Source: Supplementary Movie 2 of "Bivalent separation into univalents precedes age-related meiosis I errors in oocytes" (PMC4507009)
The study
The authors film live oocytes from young and naturally aged mice through meiosis I and follow every kinetochore (KT) in 3D, to study how chromosomes segregate and how this changes with maternal age.

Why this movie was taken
It is an example of the imaging and tracking method. One oocyte from an aged (16-month-old) BDF1 mouse, injected with mRNAs for 2mEGFP-CENP-C (kinetochores, green) and H2B-mCherry (chromosomes, shown in blue), matures in culture. Confocal stacks (17 planes, 1.5 µm apart) were taken every 3 min and reconstructed in 3D; KT signals in the study were peak-enhanced and background-subtracted. Single view in a box with a grid; grid unit 5 µm. Spheres mark detected KT positions and lines their tracks; coloured spheres mark the KTs of one chromosome picked out by the authors. The printed clock is hh:mm after nuclear envelope breakdown (NEBD), from -0:21 to 08:29.

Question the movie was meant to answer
How do the chromosomes and their kinetochores move through meiosis I in an aged oocyte, and where does each kinetochore end up?

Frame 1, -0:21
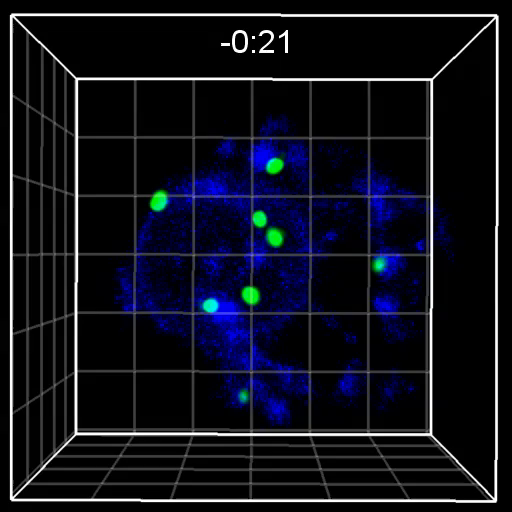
This mouse oocyte is about to enter meiosis I, a division that separates homologous chromosomes. It should carry 20 bivalents, each a pair of homologs held together by crossovers and by cohesin along the arms. Each homolog has two sister kinetochores, which normally act as one unit and face one pole, so the sisters stay together until meiosis II. After NEBD, an acentrosomal spindle has to assemble, capture the kinetochores and pull the homologs apart. In other work, cohesin declines with maternal age, loosening bivalents and sister centromeres (PMC4755749). Following every kinetochore in this aged oocyte tests whether each reaches the pole it should.

For now, the oocyte is still in late prophase arrest or just leaving it, with an intact nucleus according to the clock. H2B-mCherry shows diffuse, uncondensed chromatin with no separate bivalents, across a region nearly 30 µm wide on the back grid. Perspective enlarges anything nearer the viewer, by up to about a third, so the true width is probably about 25 µm. Part of the chromatin forms a rim around a dark sphere, roughly 13 µm after the same allowance and most likely the nucleolus. In other mouse oocytes such a rim gathers centromeric chromatin as the oocyte becomes competent to mature (PMC10380668). CENP-C marks only about eight to eleven large foci, several on that rim or beside dense chromatin, far fewer than 40 homolog kinetochores. Centromeres are therefore probably clustered, though peak enhancement may hide weaker ones.

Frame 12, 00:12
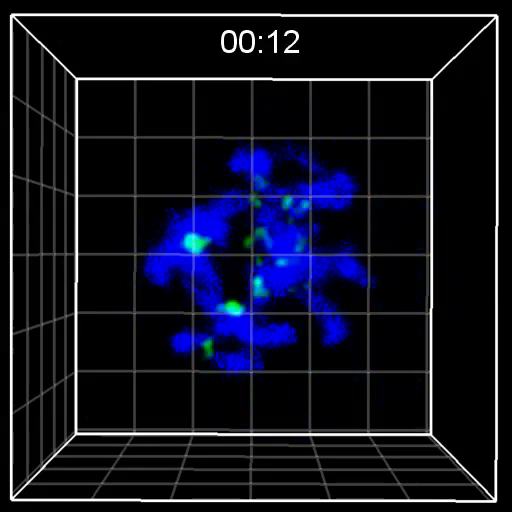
The oocyte has left prophase arrest and is turning its nucleus into compact bivalents ready for capture, most likely as rising cyclin B1-CDK1 activity dismantles nuclear structure and condensin compacts the DNA. The chromatin-rimmed sphere shrinks to about 11 µm just before NEBD and is gone by 00:00, which supports reading it as the nucleolus disassembling. H2B-mCherry chromatin becomes denser and draws inward into thick, arm-like masses about 20 µm across, with the sharpest change around NEBD. Nucleolar loss and nuclear collapse probably contribute to this gathering; cytoskeletal forces may too, but neither actin nor microtubules are labelled.

Centromere clusters come apart slightly later. From 00:00 to 00:12, most large CENP-C foci split into many smaller, dimmer ones, as expected if each now contains fewer centromeres, while two bright clusters persist. Releasing them should let kinetochores be captured individually, but they remain scattered, with no plate or two-sided arrangement yet.

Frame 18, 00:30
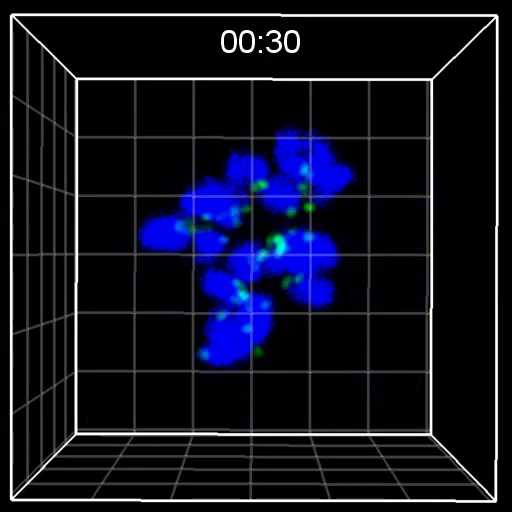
The oocyte is finishing the conversion of tangled chromatin into separate, compact chromosomes and releasing its last large centromere clusters. H2B-mCherry arms shorten and thicken into rounded, smooth-edged masses with clear gaps between them, although the whole set still spans about 20 µm. Individual compaction, probably driven by condensin, therefore now outpaces gathering; most masses probably still hold several bivalents.

The two bright CENP-C clusters break up one after the other, the first abruptly between 00:15 and 00:17 and the other over the next several minutes. About 30 smaller foci are now distinguishable, still below the 40 expected, and one bright central group persists through clustering or overlap in depth.

Many kinetochores now lie on the inner sides of the masses, with chromatin extending outward. In other mouse oocyte work, microtubules first assemble into an apolar spherical spindle whose surface the chromosomes occupy (PMC12457643); that is a plausible cause here, but microtubules are unlabelled. There is still no plate, nor any clear pairing of homologous kinetochores.

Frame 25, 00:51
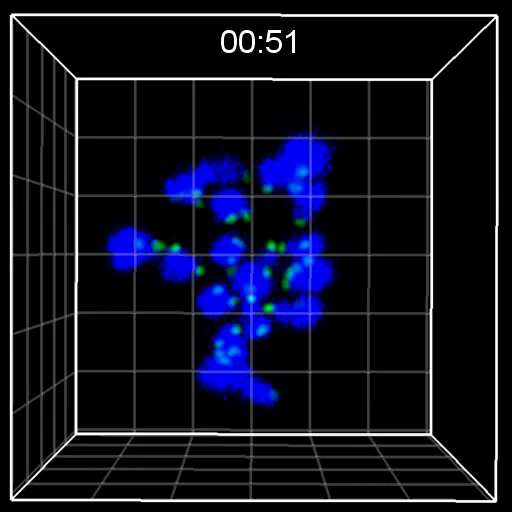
The oocyte is now separating its bivalents from one another, so their kinetochores can be captured individually. H2B-mCherry masses break up into about a dozen rounded bodies and small groups, some only about 3 µm across, as expected for single compact bivalents. The upper and lower groups are still fused or overlap in depth. The last bright central CENP-C cluster tightens until 00:36, then breaks into smaller foci by 00:45. Roughly 35 foci are now distinguishable, close to the expected 40.

The set is also spreading, mainly across its short axis, from about 15 to 19 µm, and less along its long axis, from about 22 to 24 µm, as several bodies move outward and the gaps widen. The gathering seen around NEBD has therefore reversed. Many kinetochores still face the interior, although one sits at the outer tip of the lower group. This favours outward pushing by a growing central microtubule mass, as described in other mouse oocytes, but remains a guess without a microtubule label. No plate or spindle axis is evident.

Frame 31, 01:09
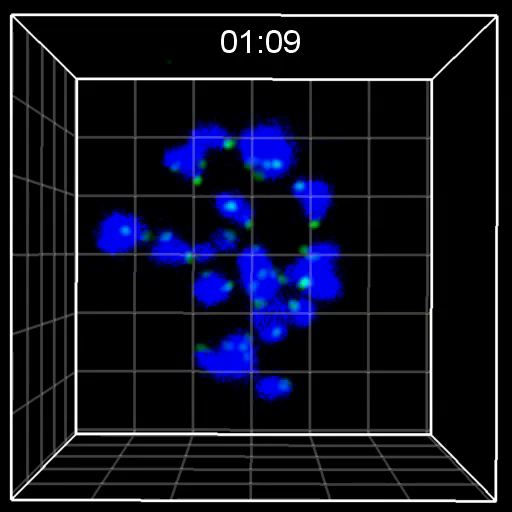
The oocyte is still pulling its chromosome bodies apart from one another, and a few bivalents now show what look like two homologous kinetochores facing opposite ways. One H2B-mCherry body leaves the upper right-hand group by about 01:03, with a CENP-C focus at each end. A body further left also has foci near both ends. Separate microtubule pulls on the two homologs could produce this while crossovers and cohesin hold them together. The pairing is a guess from position alone, and the axes differ, so these bivalents do not share a spindle axis.

A small body also breaks visibly from the lower group by 01:09, after being joined by a narrow neck. It carries a single CENP-C focus, at its outer tip, so it may be only one homolog of a bivalent whose connecting chromatin has thinned below detection.

The set widens only slightly, to about 24 µm. The upper bodies now border a chromatin-poor space, with many kinetochores on its inner edge. That fits the central microtubule mass proposed earlier, and perhaps the chromosome belt described in other mouse oocytes (PMC12457643), although viewing the volume in projection could mimic a ring. About 35 foci remain distinguishable, and there is no plate.

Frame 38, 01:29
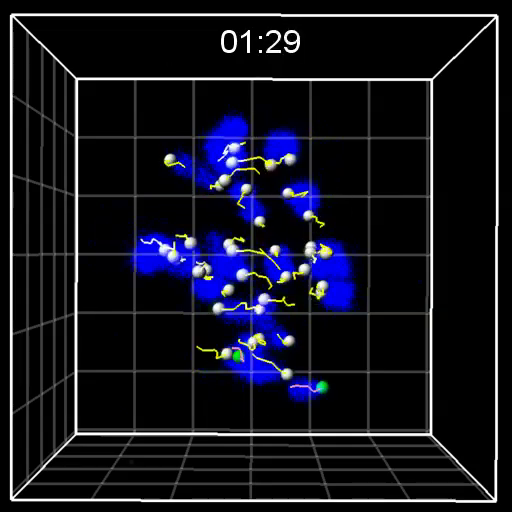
The kinetochores are now moving individually, probably through short-lived microtubule attachments, but they are not yet ordered along one spindle. Tracking begins at 01:15, with nearly all 40 expected kinetochores distinguishable. A tight kinetochore cluster at the top splits by 01:21, two members jumping about 2–3 µm sideways and then slowing; the chromatin they occupied then resolves into separate bodies. One central kinetochore travels over 4 µm while others barely shift. The longest tracks run mostly crosswise to the set's 24 µm long axis, in both directions, perhaps an early hint of a spindle axis. The outlying left body moves inward about 3 µm, but no plate forms.

The authors' chosen pair joins a kinetochore in the lower group to the single one on the detached lowest body, which supports that body being one homolog of a bivalent that reaches back into the group. Their separation grows from about 6 to 7.5 µm, far enough to suggest a stretched bivalent or parted homologs; projection and unresolved thin chromatin prevent a decision.

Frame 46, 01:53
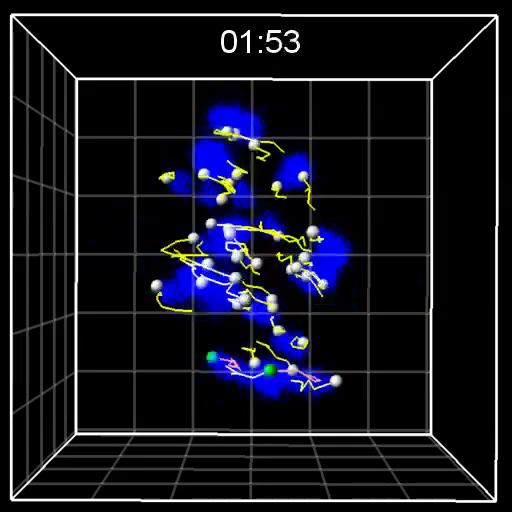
Kinetochores now make long, directed runs, mostly along one crosswise direction, probably as a bipolar spindle axis begins to take hold. One kinetochore below the centre travels about 5 µm outward by 01:41, trailing a thin strip of chromatin, then stalls and turns. Another crosses the centre the same way at about 1 µm/min late in the interval. Kinetochores leading chromatin, then stopping, suggest microtubule pulling on attachments still being corrected.

The chromatin outline shrinks from about 19 to 16 µm across, because the outlying left body joins the central mass. This is not congression: the kinetochores themselves stay as widely spread, at about 14–15 µm across, and the set is still about 25 µm long.

The authors' pair fluctuates, then closes to about 5 µm as both kinetochores shift the same way. The chromatin around them is now continuous, which favours a stretched, intact bivalent over the parted homologs considered earlier.

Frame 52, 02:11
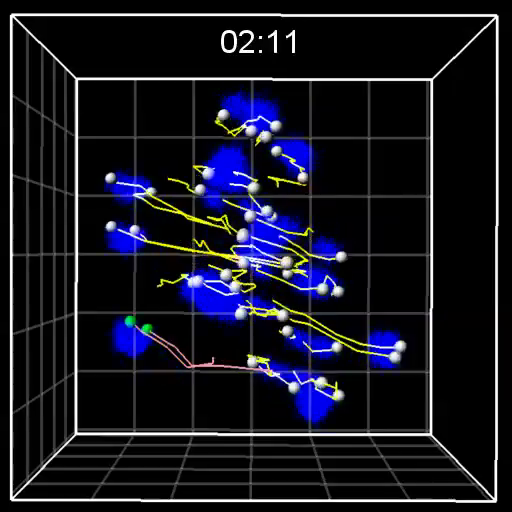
The spindle now seems bipolar enough to haul whole bivalents toward opposite sides. Three chromosome bodies move left and one moves down to the right, each carrying two closely spaced kinetochores. This indicates a crosswise, slightly tilted spindle axis. At this early stage it is more likely misattachment or transient capture by one pole than segregation, because the paired kinetochores travel together instead of parting.

The authors' pair shows this best. Between 01:53 and 01:56 its inner kinetochore jumps about 5 µm to join its partner, and the stretched chromatin becomes one round body. The bivalent therefore probably recoiled after losing one attachment, which supports its being intact. Both kinetochores then travel left together, at first nearly 1 µm/min, then more slowly, reopening to about 1.5 µm. On the right-moving and upper left bodies, kinetochores lead, suggesting poleward pulling.

These one-sided runs carry bivalents away from the middle and widen the set from about 16 to 25 µm.

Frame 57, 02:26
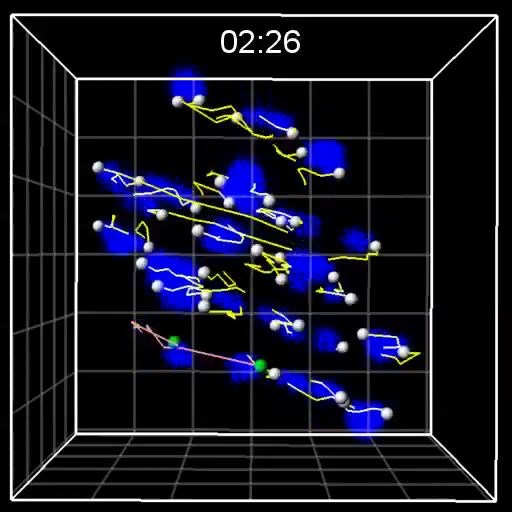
Several bivalents hauled toward one side now seem to be regaining opposing attachments, as expected when attachment errors are corrected. The right-hand body stalls, and its kinetochores swing from roughly stacked to about 4 µm apart along the crosswise axis. The lower of the two left-hand bodies opens from about 2 to nearly 5 µm, as if pulled both ways. The topmost body, however, breaks away leftward with both kinetochores close together, so correction is uneven and no plate forms.

The authors' pair is strikingly unstable. It opens to about 3.5 µm by 02:20, closes by 02:23 as the outer kinetochore catches up, then one member jumps about 7 µm toward the centre in three minutes. The chromatin splits into two smaller patches almost 8 µm from kinetochore to kinetochore. A weakened, overstretched bivalent is plausible, perhaps through age-related cohesin loss. The earlier recoil argued for intact linkage then, but with no chromatin resolved between the patches, separation into univalents is again possible.

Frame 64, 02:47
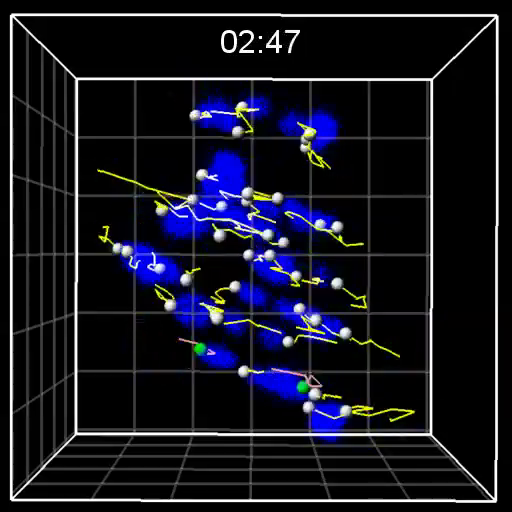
The spindle is now drawing its outlying bivalents inward from both sides, as expected when paired kinetochores gain opposing pulls. The kinetochore set narrows from about 26 to 20 µm across. The right-hand body drifts in by several µm, the lowest and topmost bodies also come inward, and the outermost upper-left kinetochore makes a late run of about 4 µm in three minutes. Many H2B-mCherry bodies stretch along the tilted crosswise axis, supporting that as the spindle axis. Order is still incomplete: the upper right body keeps its kinetochores clustered on one side, and there is no tight plate.

The authors' pair grows from about 7.5 to nearly 10 µm by 02:32, dips to about 8 µm at 02:35, then returns to 9–10 µm. It never recoils fully as it did at 01:56, and each kinetochore lies toward the outer end of its chromatin, as if pulled to opposite poles. Sustained separation with a partial spring-back fits a hyperstretched bivalent, though separated homologs remain possible. A neighbour's chromatin now overlaps the right-hand partner, so a thin remaining link cannot be excluded.

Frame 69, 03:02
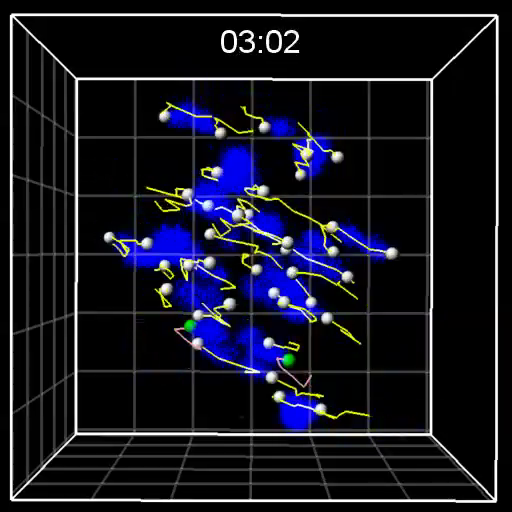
The spindle is now giving more bivalents opposing pulls, though it still has no ordered plate. The upper right body's clustered kinetochores splay to opposite sides between 02:53 and 02:59, ending about 3.5 µm apart, as expected if a one-sided attachment was corrected. The topmost body stretches along the tilted crosswise axis, its outer kinetochores parting from about 4 to 5 µm. The lowest body drifts about 2.5 µm toward the spindle centre, keeping its separation, as in congression.

Pulling is not yet balanced. A right-hand kinetochore runs about 5 µm outward, drawing out a tongue of chromatin, then stalls by 02:59; with its partner possibly left behind, the set widens again to about 24 µm.

The authors' pair shifts inward as a unit by roughly 2 µm, holding 8–9.6 µm apart. Coordinated movement at near-constant separation could mean a hyperstretched link, or univalents carried by the same spindle movement. A neighbour's kinetochore runs 4–5 µm to the left partner, bringing overlapping chromatin that hides any connection.

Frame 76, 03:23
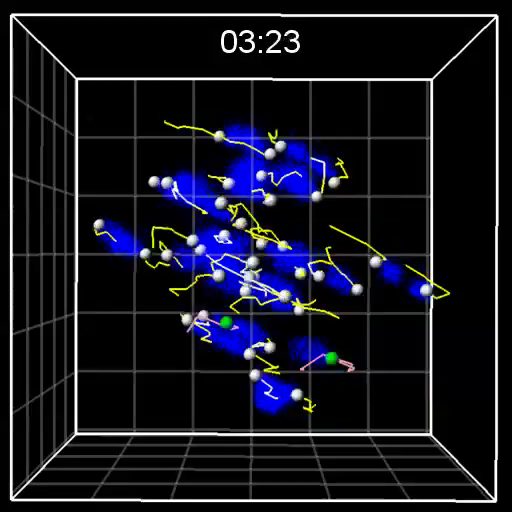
The spindle now pulls most bivalents along one shared, tilted axis, a sign that more of them have attachments to both poles. Many H2B-mCherry bodies lie parallel and elongated, with kinetochores near opposite ends. The topmost bivalent congresses nearly 5 µm inward at roughly constant kinetochore spacing, while the left-hand one is drawn out from about 3 to 4.5 µm. Balance is still poor. The right-hand bivalent's inner kinetochore follows its partner outward, so it was not simply left behind; the chromatin between them thins into two lobes, and the outer kinetochore retreats about 2 µm by 03:23.

In the authors' pair, both kinetochores step 4–5 µm rightward between 03:08 and 03:14 while their lowest neighbour barely moves. Separation peaks near 11 µm, then falls to about 9.5 µm. The right partner's chromatin is now isolated by a clear gap, favouring separated univalents, possibly through age-related cohesin loss. Their shared step, however, could reflect a tether too thin to resolve.

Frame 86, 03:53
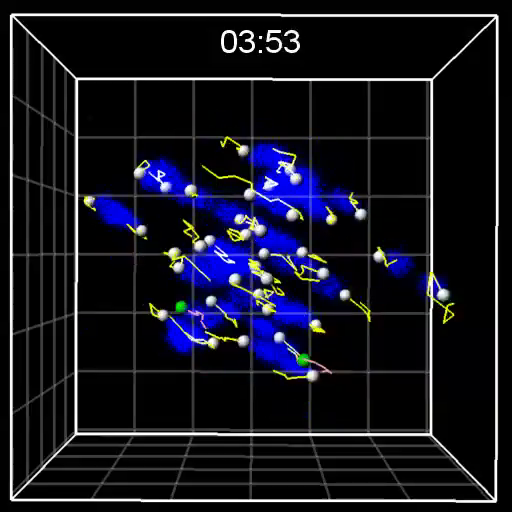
The spindle now shifts whole bivalents along its tilted axis, still failing to hold them at one equator. The lowest bivalent, earlier congressing, shoots about 5 µm up and left by 03:29, nearly 1 µm/min, with both kinetochores travelling together. It slows, apparently crosses the spindle middle, then turns back about 2 µm after 03:44. That suggests temporarily one-sided pulling followed by a returning opposing force. The set shortens across the spindle from about 22 to 19 µm but still spans about 30 µm along it, so no plate forms.

The right-hand bivalent is strongly stretched: its kinetochores reach about 7 µm apart, snap to under 5 µm at 03:47, then reopen to over 6 µm. The recoil favours an elastic link despite the gap between chromatin lobes.

The authors' pair behaves similarly. It opens from about 9.5 to 12 µm by 03:41, springs back to about 9 µm at 03:50, then reopens to 11.5 µm by 03:53. Such a recoil favours a thin elastic link here too, weakening the univalent reading, although independent motion of two univalents could mimic it. Both partners shift left, more nearly straddling the spindle middle, and a neighbour now closes the chromatin gap around the right partner, so any tether stays hidden.

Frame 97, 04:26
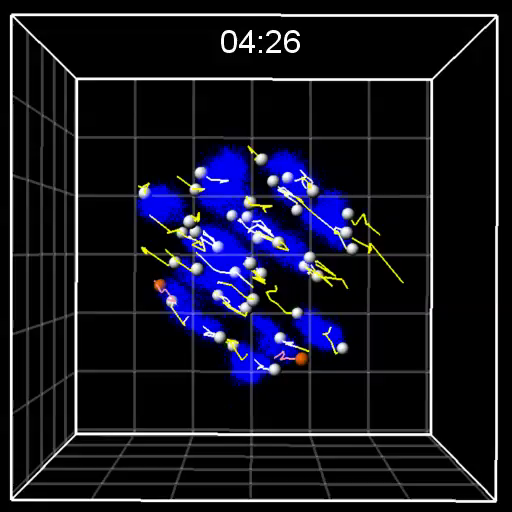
The spindle now gathers its bivalents toward one equator, having balanced the pulls on its worst outliers. The far left bivalent moves inward about 6–7 µm, fastest around 04:05–04:08, and merges with its neighbours by 04:14. The overstretched right-hand one returns too: its outer kinetochore travels nearly 8 µm inward, mostly after 04:05, dragging its small chromatin lobe back. That supports the elastic link proposed earlier, although crowding then hides which kinetochore is its partner. The set shortens from about 30 to 20 µm along the tilted axis, and most H2B-mCherry bodies lie parallel. Kinetochores remain too scattered for a tight metaphase plate.

The authors' pair goes the other way. It closes to about 10 µm by 04:05, widens slowly, then parts to about 13.5 µm between 04:20 and 04:26. The authors change its marking then; in their companion movie of another aged oocyte, the same marking denotes a hyperstretched chromosome, before its homologs move independently. Both homologs still sit at opposite edges of the gathered set, as if pulled to opposite poles. A bivalent held by a failing link, plausibly from age-weakened cohesin, therefore fits better than two free univalents, but neighbouring chromatin hides any thin tether.

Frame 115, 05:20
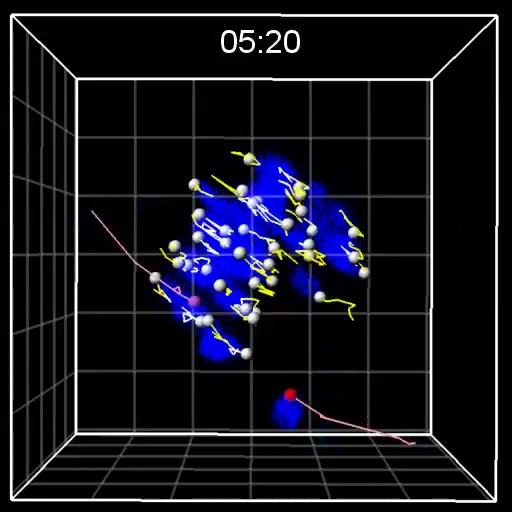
The oocyte has now split its weakest bivalent into two univalents, while the spindle aligns the rest. The authors' pair widens from about 14 to 16 µm by 04:44. Both homologs then shoot outward in opposite directions, reaching about 20 µm apart at 04:47, 26 µm at 04:53 and nearly 34 µm at 05:02 on the back grid, perhaps nearer 30 µm in reality. Each carries its own H2B-mCherry patch, with its kinetochore leading outward. Simultaneous release under tension suggests that a tether, probably weakened by cohesin loss, held until 04:44–04:47.

The univalents then reverse. The upper left one returns first, at nearly 2 µm/min, and rejoins the mass by about 05:08; the other follows mainly after 05:11, covering about 7 µm in its fastest three minutes. Its kinetochore, leading outward at 04:53, has swung to the inner side by 05:02 and leads the return, suggesting re-attachment toward the opposite pole. Neither univalent visibly splits its sisters.

The remaining kinetochores tighten from about 21 to 16 µm along the spindle axis, forming a loose plate. No anaphase is evident: only this pair has parted.

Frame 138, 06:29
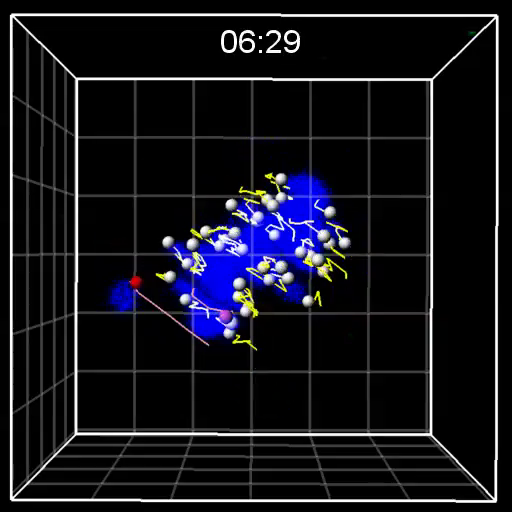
The spindle is settling its intact bivalents into a metaphase-like arrangement while the two univalents keep switching attachments. By 06:29 most kinetochores form two rough rows flanking a compact H2B-mCherry band lying across the tilted spindle axis, as expected when homologs face opposite poles under balanced tension.

The lower univalent completes its return and meets its former partner twice at the plate's edge, to within about 1 µm at 05:32 and again at 05:44, with 3–4 µm between them in the meantime. The contacts are brief: by 05:47 they are about 10 µm apart and by 05:53 nearly 17 µm, one up-left and one below, each with its own chromatin. Stable re-association is therefore unlikely; chance passage or transient pulling by the same pole is likelier. Because they overlap at 05:44, which homolog went which way rests on the authors' 3D tracks. The upper left one then moves inward, while the other shuttles outward until 06:05, reverses and crosses past it at about 1 µm/min.

By 06:29 they have exchanged sides, about 8 µm apart. Such reversals suggest each univalent's paired sisters attach mainly to one pole at a time, without the homolog tension that stabilises attachments. No sister splitting or anaphase is visible.

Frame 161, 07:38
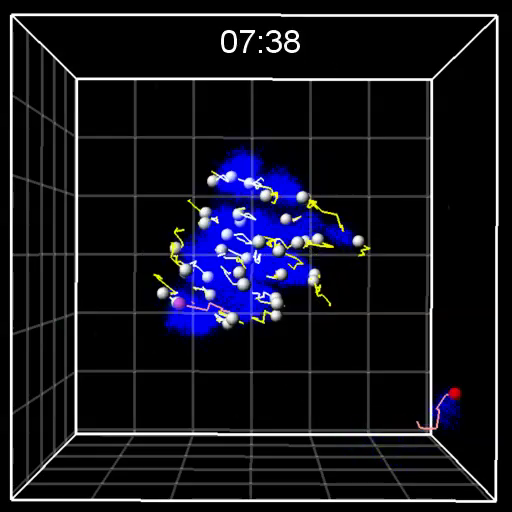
The spindle has flung one univalent far out on one side, while its former partner keeps switching direction at the edge of the main chromosome mass and begins to show two separate sister kinetochores. The outer left homolog runs past the lower edge of the mass, about 15 µm by 06:41 (averaging 1.3 µm/min, at most over 2) and 11 µm more by 06:53. Unlike at its first release, its chromatin travels ahead while its kinetochore stays on the side facing the mass. Simple pulling of that kinetochore outward therefore fits poorly; forces on the chromosome arms or carriage along spindle fibres are a guess, and orientation in depth is unknown. It then wanders several µm, some 20 µm from the centre of the mass and about 14 µm from its nearest kinetochores.

The other moves about 8 µm up-left by 06:53, returns by 07:05 and later drifts left again, ending about 25 µm from its partner. Its single kinetochore resolves into two, 1–1.5 µm apart, at 07:05–07:17 and again at 07:32–07:35, closing in between. This first visible sister splitting suggests that cohesion at its centromeres is loosening, as may happen with age.

The remaining bivalents do not enter anaphase. Their two rows blur and the band broadens, so the settling I described was premature, unless the plate has tilted in depth. On the right, two kinetochores open from about 2 to 6 µm after 07:26, perhaps one bivalent regaining opposing attachments.

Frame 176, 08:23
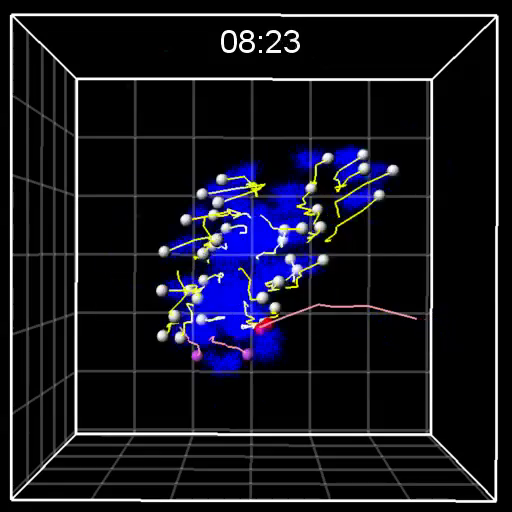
The oocyte has entered anaphase I, most likely because APC/C activated separase, which cleaves the arm cohesin holding bivalents together. By 08:08 many kinetochores again formed two rows, so the alignment recovered. These rows begin to part by 08:23: the outermost kinetochores run about 3–5 µm outward in opposite directions, mostly in the last few minutes, pulling out H2B-mCherry tongues, while many others have moved only about 1 µm and the central chromatin is still joined. Such coordinated opposite runs are unlike the earlier one-sided excursions.

The univalents enter anaphase differently. The distant one drifts slowly until about 08:02, then travels some 14 µm inward at up to 1.4 µm/min, its kinetochore on the side toward the mass; its sisters remain almost together beside the mass as anaphase begins. Its former partner's sister kinetochores, at most 1.5 µm apart before, open to nearly 3 µm at 07:44, close, reopen by 08:05 and exceed 4 µm by 08:23. Because this widening precedes anaphase, opposing poles are probably pulling on weakened sister cohesion, so this univalent no longer attaches mainly to one pole as I proposed. Premature sister separation is likely, but not yet complete.

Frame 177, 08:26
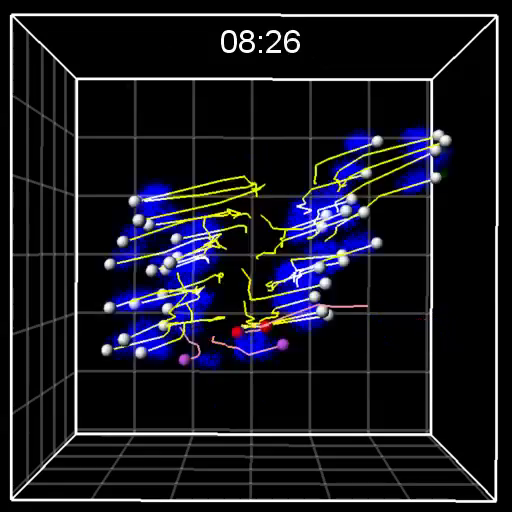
The intact bivalents have now divided, apparently cleanly, most likely because separase has cut their arm cohesin. Within three minutes most kinetochores run another 3.5–5.5 µm outward, typically about 1.5 µm/min, together and in opposite directions. Chromatin trails behind, and the central mass joined at 08:23 opens into a gap about 5 µm or more wide. About 19 unmarked kinetochores lie on each side, as expected if 19 bivalents each send one homolog each way.

The two univalents instead behave more like mitotic chromosomes. The one whose sisters had already parted opens from about 4 to 8.5 µm, its sister kinetochores moving in opposite directions. At least the left sister has its own chromatin patch, so premature sister separation now looks essentially complete. The former long-distance traveller stays in the middle, its kinetochores opening to about 2.5 µm around a shared chromatin mass. Opposing attachments probably pull its sisters too, but remaining centromeric cohesion, or balanced pulling, may be holding it back.

